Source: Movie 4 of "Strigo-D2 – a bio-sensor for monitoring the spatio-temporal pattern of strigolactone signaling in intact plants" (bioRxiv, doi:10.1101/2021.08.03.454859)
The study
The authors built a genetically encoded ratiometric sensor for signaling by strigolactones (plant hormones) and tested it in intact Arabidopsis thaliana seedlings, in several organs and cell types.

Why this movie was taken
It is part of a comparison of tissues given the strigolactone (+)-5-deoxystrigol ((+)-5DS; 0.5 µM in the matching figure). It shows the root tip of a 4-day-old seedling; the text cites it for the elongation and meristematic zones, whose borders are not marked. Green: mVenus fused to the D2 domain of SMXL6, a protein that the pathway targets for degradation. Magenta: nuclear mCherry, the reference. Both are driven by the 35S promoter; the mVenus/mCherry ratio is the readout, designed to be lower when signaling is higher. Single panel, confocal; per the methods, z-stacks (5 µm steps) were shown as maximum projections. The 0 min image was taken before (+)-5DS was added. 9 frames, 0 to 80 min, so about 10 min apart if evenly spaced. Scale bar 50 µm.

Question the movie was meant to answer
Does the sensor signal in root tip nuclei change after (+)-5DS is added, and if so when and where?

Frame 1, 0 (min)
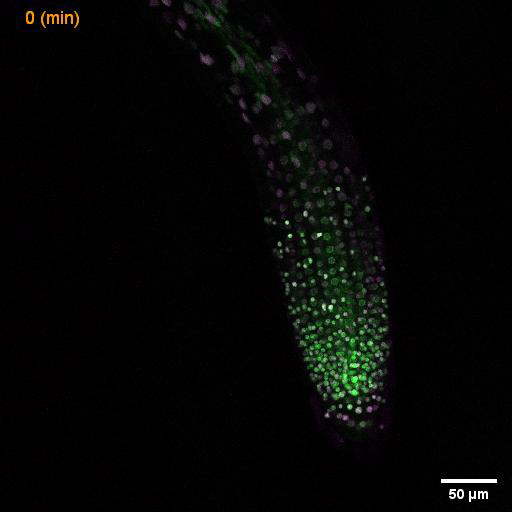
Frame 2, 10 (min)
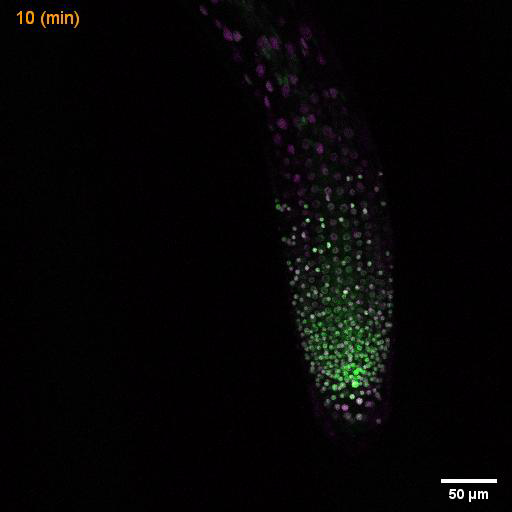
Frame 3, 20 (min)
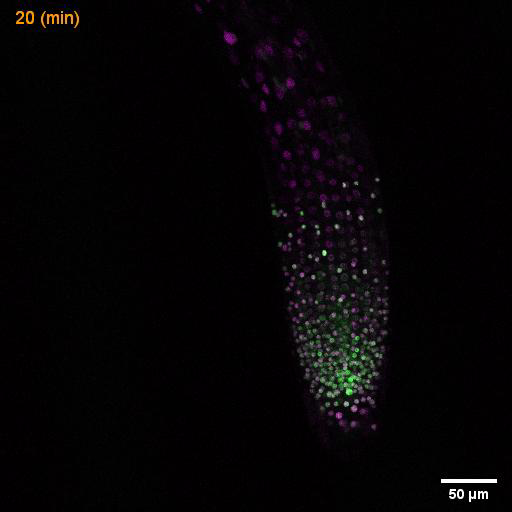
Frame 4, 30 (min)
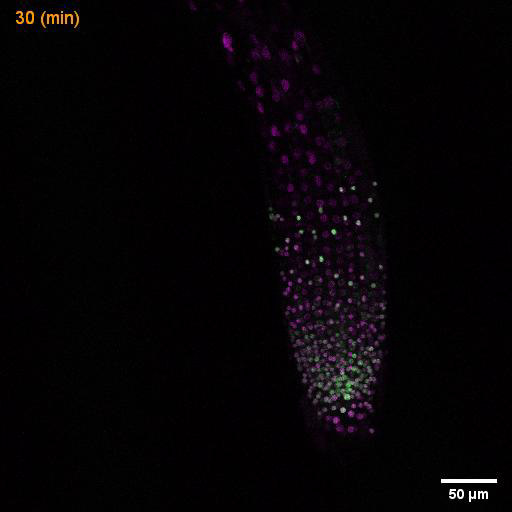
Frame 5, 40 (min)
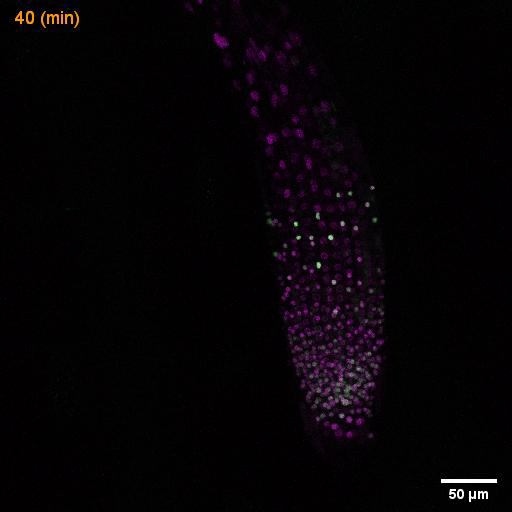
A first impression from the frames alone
A distinct cell population keeps the sensor for 80 min beside cells that destroy it. Seen: compact nuclei that carry both reporters at 0 min remain mVenus-rich through 80 min and keep their positions relative to one another, while the larger, paler nuclei beside and beneath them become mCherry-dominated by 20 to 40 min. Established: the lateral root cap covers the meristem and its shootward end dies near the start of elongation. Inference: these are probably old lateral root cap cells. If they lie at the surface, poor hormone access is unlikely, so low D14 or MAX2, too little native SMXL partner, or waning ubiquitin-proteasome activity before programmed death would fit. The last option would make the sensor an unintended reporter of failing proteolysis. The background describes no insensitive population.

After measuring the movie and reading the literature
Some root-tip nuclei keep a strigolactone-degradable sensor
In one Arabidopsis root tip given a strigolactone, 17 of 49 nuclei followed in a zone 150 to 250 µm from the tip kept the degradable sensor from 10 to 80 minutes while the other 32 mostly lost it, and similar bright nuclei appear in a second root, mainly at its edges.

What cannot be said comes first. No root cap marker, depth data, second degron, mock-treated root or d14 root tip is available, so cell identity and cause are inferred.

What is seen is solid in one root. A degradable strigolactone sensor should fade where the hormone is perceived. In a zone 150-250 µm from the tip, 49 of 84 nuclei could be followed from 10 to 80 min. Seventeen of 49 kept the sensor: ratio 1.13 to 1.08, mVenus 91 to 86. The other 32 went from 0.91 to 0.27 with stable mCherry. Because the split is by outcome, the divergence is partly by definition; independent support is that retained nuclei are smaller, brighter in mCherry and spatially limited: 14 of 62 at 160-240 µm, 1 of 22 at 240-280, none of 31 beyond. Single-channel views show them.

Several measurements temper this. The groups differ already at 10 min. Some retained nuclei dim, to as little as 0.31 of their start. Seven of 17 mCherry-bright nuclei lose the sensor. Small non-retained nuclei have a raised ratio, 0.47, and some nuclei nearer the tip pass the cut-off. The change from 0 to 10 min could not be tracked.

A second root repeats the pattern with smaller support. Of 23 nuclei at about 180-211 µm, 9 are bright at the last frame and 7 of those are in the outer part. The flank-centre contrast is strong at 211 µm (1.26 vs 0.41), weaker at 180 µm (1.24 vs 1.00) and absent at 148 µm. Unlike in Movie 4, many meristem nuclei there also remain near ratio 1. The bright groups advance with the tip.

Position and the limit near elongation suggest the oldest lateral root cap cells, at about 75%. Low D14 or MAX2 is the simplest cause; their promoters are visible mainly in inner tissue. Declining proteolysis before death, poor uptake and high sensor load remain open. The nuclei persist for 70 min, whereas executed death includes nuclear envelope leakage, so they could at most be in a preparatory state.

The paper displays these nuclei in Fig 6A, and R3 ends above R2 in Fig 6B, against a text that describes a gradual gradient, as does the published version. I did not open Fig 7 or published Fig S9. The nearest opened paper, PMC8774841, already reports slow guard cells beside fast pavement cells; what is left is a more persistent case in a likely root cap population.

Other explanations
1. Failing ubiquitin-proteasome function before programmed death (about 15%). For: region R3 stays above R2 late in Fig 6B. Against: retained nuclei keep both reporters for 70 min, while death execution includes nuclear envelope leakage; an earlier preparatory state is not excluded. Proteolysis was not measured.
2. Poor uptake or fast removal of the hormone (about 15%). Not measured; surface position, itself inferred, would make poor access less likely.
3. High sensor load slowing a normal machinery (about 10%). For: retained nuclei start near 3x brighter (91 vs 31), and guard cells, with the highest ratio, are also slow. Against: 7 of 17 mCherry-bright band nuclei lose the sensor, and 33 of 36 tracked lower-meristem nuclei are non-retained, with median green falling from 72 at 10 min to 16.
4. Other cell identity, such as epidermal subset or recently divided cells (about 7% as the main account). Not excluded without markers.
5. Saturation, chroma blur, bleed-through or autofluorescence (about 3%). Against: single-channel views, sequential detection, ratio images in Fig 6A. The 0.47 of small controls shows blur may contribute partly.

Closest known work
Nearest, opened in passages: PMC8774841, the published version. Same: sensor, hormone, root tip, and the argument that neighbouring cell types differ (guard vs pavement cells). Differs: guard cells are delayed and reach a minimum at about 90 min. Left as new: naming and counting a compact-nucleus group that holds the sensor to 80 min, and its likely cap identity.
PMC7615778 (opened in passages): death of distal LRC cells; no hormone degron in the passages returned.
Not opened: PMC10980337 (LRC death commentary), PMC13172465 (brassinosteroid in LRC), PMC9073322 and PMC13233607 (SMXL targeting), PMC4338584 (Jas9-VENUS degron). Their abstracts or openings as shown do not report such cells.

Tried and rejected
Whole-image registration failed for frame 1 to 2; local matching was weak there, so 0 min is not used. The first tracking run gave 12 retained of 113, several dim and in the lower meristem; it was replaced by band-limited tracking. Predicting fate from brightness at 10 min gave only an enrichment (10/17 vs 7/32). Movie 5 flank-centre contrast holds strongly in only one of the bins near the zone. I looked for nuclei vanishing in Movie 5 by eye but did not count them. Six searches on degron insensitivity, LRC death and D14/MAX2 in root tips showed no direct match in titles and openings, which does not prove absence.

